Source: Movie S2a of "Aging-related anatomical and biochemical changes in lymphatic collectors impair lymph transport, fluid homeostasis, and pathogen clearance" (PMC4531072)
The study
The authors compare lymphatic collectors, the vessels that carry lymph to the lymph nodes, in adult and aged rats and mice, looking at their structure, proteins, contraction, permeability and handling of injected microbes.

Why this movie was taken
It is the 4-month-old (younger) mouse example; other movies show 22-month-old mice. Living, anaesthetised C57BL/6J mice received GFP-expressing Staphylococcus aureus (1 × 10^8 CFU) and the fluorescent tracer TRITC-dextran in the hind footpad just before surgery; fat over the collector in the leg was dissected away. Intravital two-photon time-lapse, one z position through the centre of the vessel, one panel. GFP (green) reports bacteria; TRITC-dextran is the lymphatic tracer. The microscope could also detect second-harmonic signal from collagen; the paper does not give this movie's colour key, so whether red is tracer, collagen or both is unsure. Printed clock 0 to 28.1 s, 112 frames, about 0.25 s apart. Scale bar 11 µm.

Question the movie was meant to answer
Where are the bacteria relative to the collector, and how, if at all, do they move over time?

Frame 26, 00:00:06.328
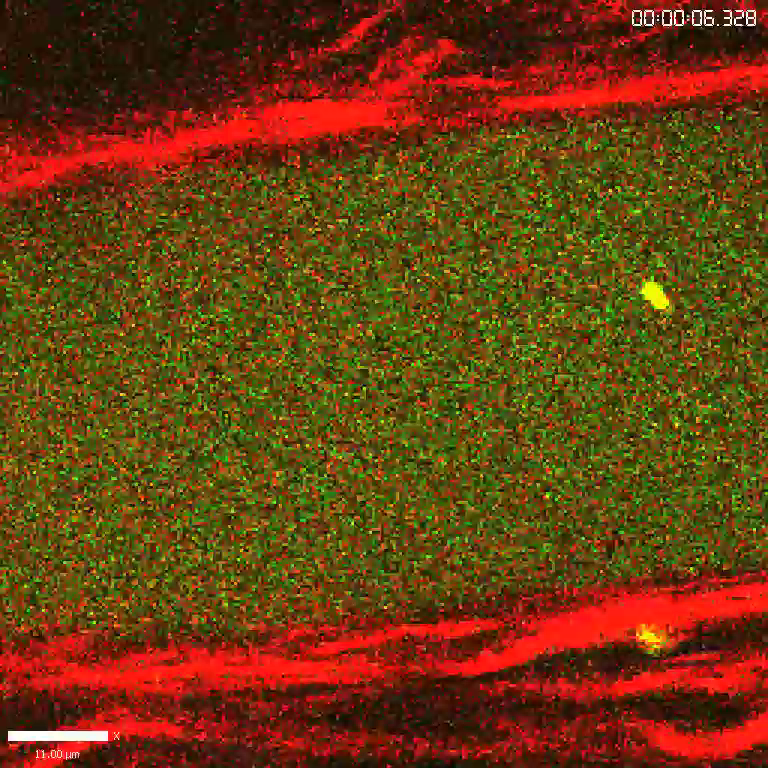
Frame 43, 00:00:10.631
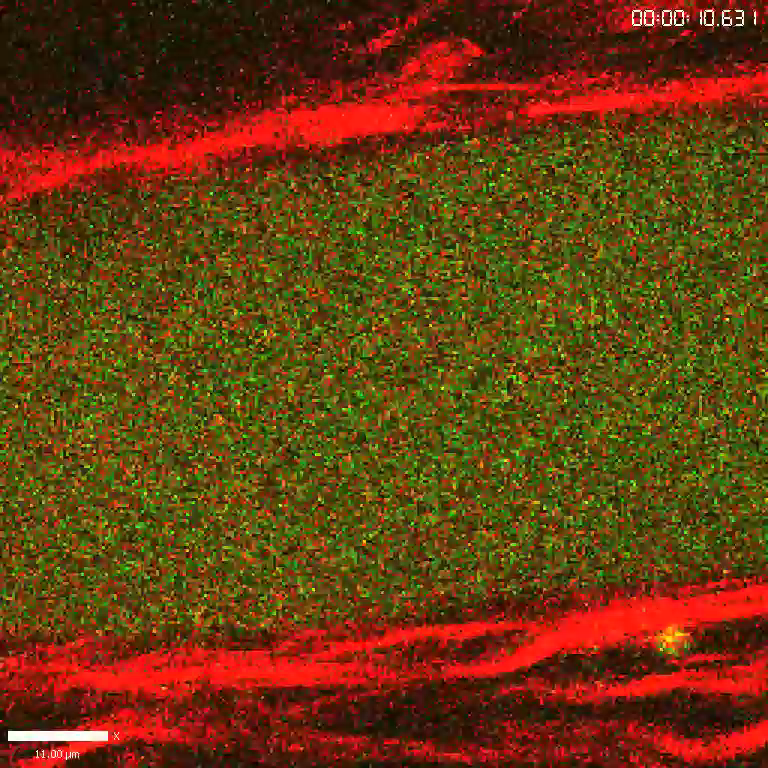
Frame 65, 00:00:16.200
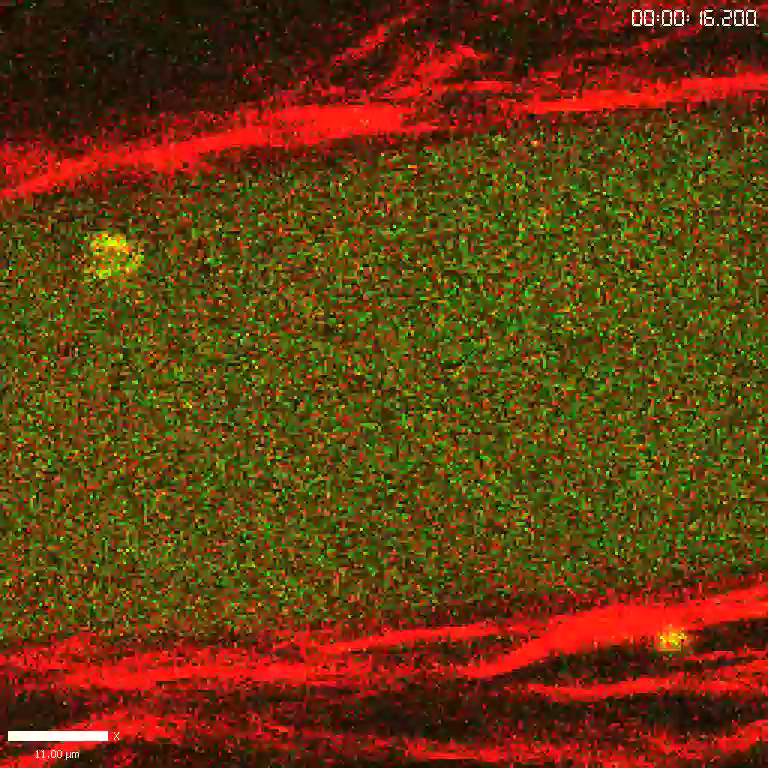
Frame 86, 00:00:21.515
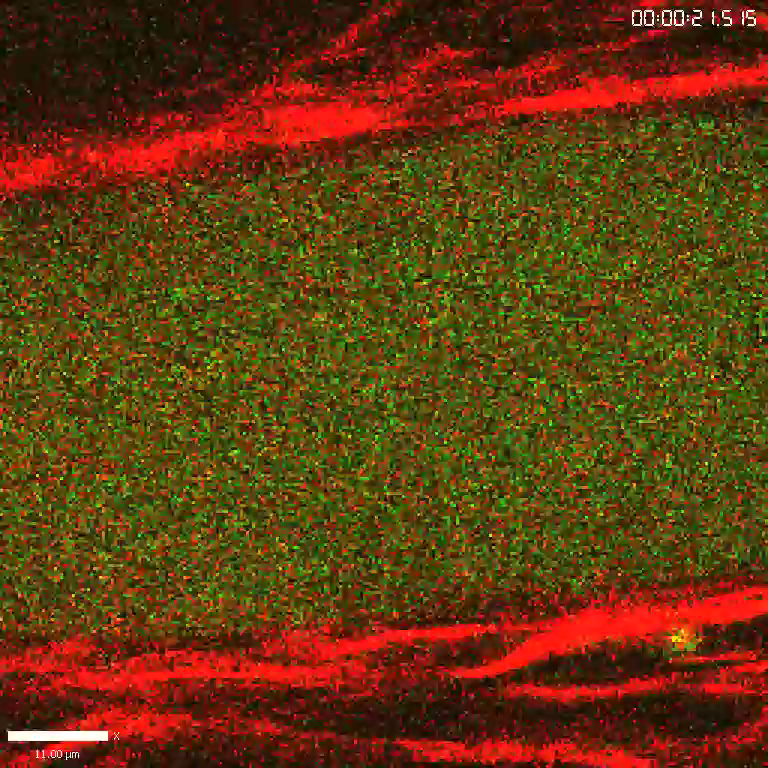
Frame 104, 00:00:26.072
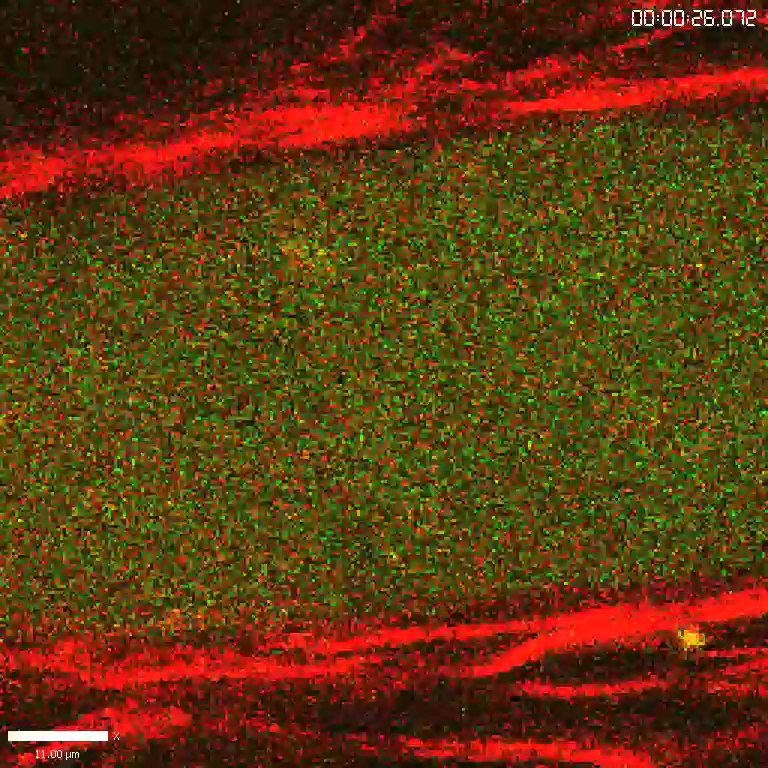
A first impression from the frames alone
One large, patchy GFP-positive body may be moving at only about a third of the local lymph speed. Seen: a mottled body about 4-7 µm across appears in frames 64, 65 and 67, and a fainter cloud of similar kind lies further downstream in frame 70. Note 7 treated the frame 64 and 65 sightings as separate arrivals because the second lies upstream. In frame 64, however, the end of the thick collagen-like bundle on that wall also seems displaced downstream by roughly 15 µm. Subtracting that shift puts the frame 64 body within a few µm of its frame 65 position. With the entry noted at frame 63, the sightings can form one track advancing about 8-9 µm per half second, then about 17 µm in 0.76 s, or roughly 17-22 µm/s. Other bodies at a similar in-plane distance moved near 57-60 µm/s, and at that speed this one would have left the field. Inference: it may travel close to the wall above or below the section, where laminar flow is slow, which would also explain its blurred, patchy look. More interestingly, it may be a bacteria-laden leukocyte rolling along or intermittently tethered to the endothelium. The link relies on shown frames only and on matching by appearance.

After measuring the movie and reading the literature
One bacterial clump lags the surrounding lymph flow
In one movie of a young mouse's leg lymph vessel, 1 of 15 tracked bacteria-labelled bodies moved at about half the speed expected for its position in the image, perhaps because it lay nearer the wall above or below the imaged slice; neither its depth nor any contact with the wall could be tested.

The decisive tests could not be run: the movie has one plane and no cell or endothelial label, so depth, wall contact and carrier identity are all untested. What can be measured is speed.

One of 15 tracked lumen bodies lags. Over consecutive frames 65-70 a mottled 4-5 µm body moves at 22-23 µm/s. That is 0.44-0.47 of the speed expected at its distance from the side wall (jitter range 0.38-0.55). The other 14, each tested against a profile fitted without it, lie at 0.72-1.15. The body stands clear of empty frames. The first reader's track is therefore right for these frames, though "a third" applies only against a faster neighbour deeper in the lumen.

The proposed refutation does not occur. The object moving at 70 µm/s in frames 67-70 is a separate compact body, and another, closer to the wall, overtakes the cloud at 30 µm/s. Both sit at 0.96-1.03 of a profile fitted without them, so lymph had not stalled in those frames. The earlier part is weaker. The body is probably the bright disc of frame 63 whose rim shows in frame 62, but frame 64 is a breathing-type jolt that I could not register, so the reader's 15 µm correction is unverified.

The cause is inferred. The image gives distance to the side walls only. A clump near the roof or floor would sit in slower lymph, and its blur rises overall from 1.3 to 2.3 µm. I give this about 60%. Several measurements go against it. The Methods state a central plane, and in a round vessel that needs 9-13 µm of defocus, too much for so bright a spot. The body was bright and compact in frame 63 when probably already slow. Its speed does not track its blur. A bacteria-laden leukocyte touching the wall remains possible, but no stop, clear tracer-free rim or cell was seen. A body of similar size runs on the profile in frames 76-78, so size alone is not the reason, though that is a single control.

No laggard was found in 2 testable movies, S2b and S2c, where faint clouds could be missed; S3 was not testable.

The paper reports only transit of bacteria here; Fig. 5 and Fig. S1 show static bacteria. Leukocyte rolling in lung collectors is published (PMC11837973), and slow near-wall flow is ordinary physics. What remains is one body, in one movie, at about half local speed. A fast z-stack with leukocyte and endothelial labels would decide.

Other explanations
(1) Leukocyte carrying bacteria, rolling on or intermittently touching the wall; about 20%. For: probable lag while bright in frames 62-63; 4-5 µm size; changing shape; leukocyte rolling is reported in lung collectors (PMC11837973). Against: nearly uniform motion with no arrest; GFP edge about 2 µm or more from the in-plane wall; no convincing tracer-free rim (green dips near -7 in frames 63 and 64 against null SD 2.5-3, not matched in red); bacteria injected just before surgery. Stops shorter than 0.25 s would be missed.
(2) Aggregate or unlabelled carrier slowed by tumbling or wall friction without specific adhesion; about 10%. For: changing shape. Against: a body of similar size runs at 54-60 µm/s, ratio 1.05 (frames 76-78); only this one large body is a size control.
(3) Wrong linking of two blurred bodies, or displacement artefact; about 10%. For: frame 64 unregistered, other bodies overlap in frames 67-69, brightness dips from 159 to 92 at frame 68 then rises to 158 (overlap masking may explain it). Against: frames 65-70 are consecutive, and apart from frame 65 the tissue shift is 2 px or less.
A global flow stall is ruled out for frames 67-70: two bodies run at 0.96-1.03 of a profile fitted without them. It is not ruled out for frames 63-67, where no other body was followed over two frames.

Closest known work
Nearest: PMC11837973 (opened). In LPS-inflamed lung collecting lymphatics, leukocytes flow at 25-500 µm/s and some roll on and adhere to the endothelium. Same: bodies slowed in a collector. Differs: leukocytes, lung, 24 h after LPS; here one GFP bacterial body of unknown carrier in a leg collector, with no contact shown. What is left as new is small: one measured laggard at about half local speed.
PMC5347029 (opened): neutrophils crawl in cremaster lymphatics at 4-6 µm/min, over 200 times slower. Crawling does not fit.
PMC8357335 (opened): micro-PIV in isolated lymphatics; notes that earlier work used lymphocytes as tracers assuming laminar, developed flow.
PMC11141778 (opened): simulated leukocyte transit; passages read concern valves and gravity.
Search listing only, not opened: PMC4401519, PMC6440485, PMC8231499, PMC3856852.

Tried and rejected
Linking the slow body to the far cloud in frame 70 (x = 629): rejected, that is the fast body. Taking the sharp near-wall body of frames 68-75 as the slow body speeding up: less likely, as it has a dim precursor at (163,198) in frame 67, keeps a step near 70 px, and leaves the cloud behind. Stall in frames 67-70: rejected. Registering frame 64: failed. Tracer-free rim of a carrier cell: inconclusive. Slow bodies in S2b and S2c: none found; an S2c body at 6.9 px/frame hugging the lower wall was not counted, because the wall explains it. My first draft said blur grew steadily and that the motion was very regular; the values do not fully support either, and both are narrowed here.

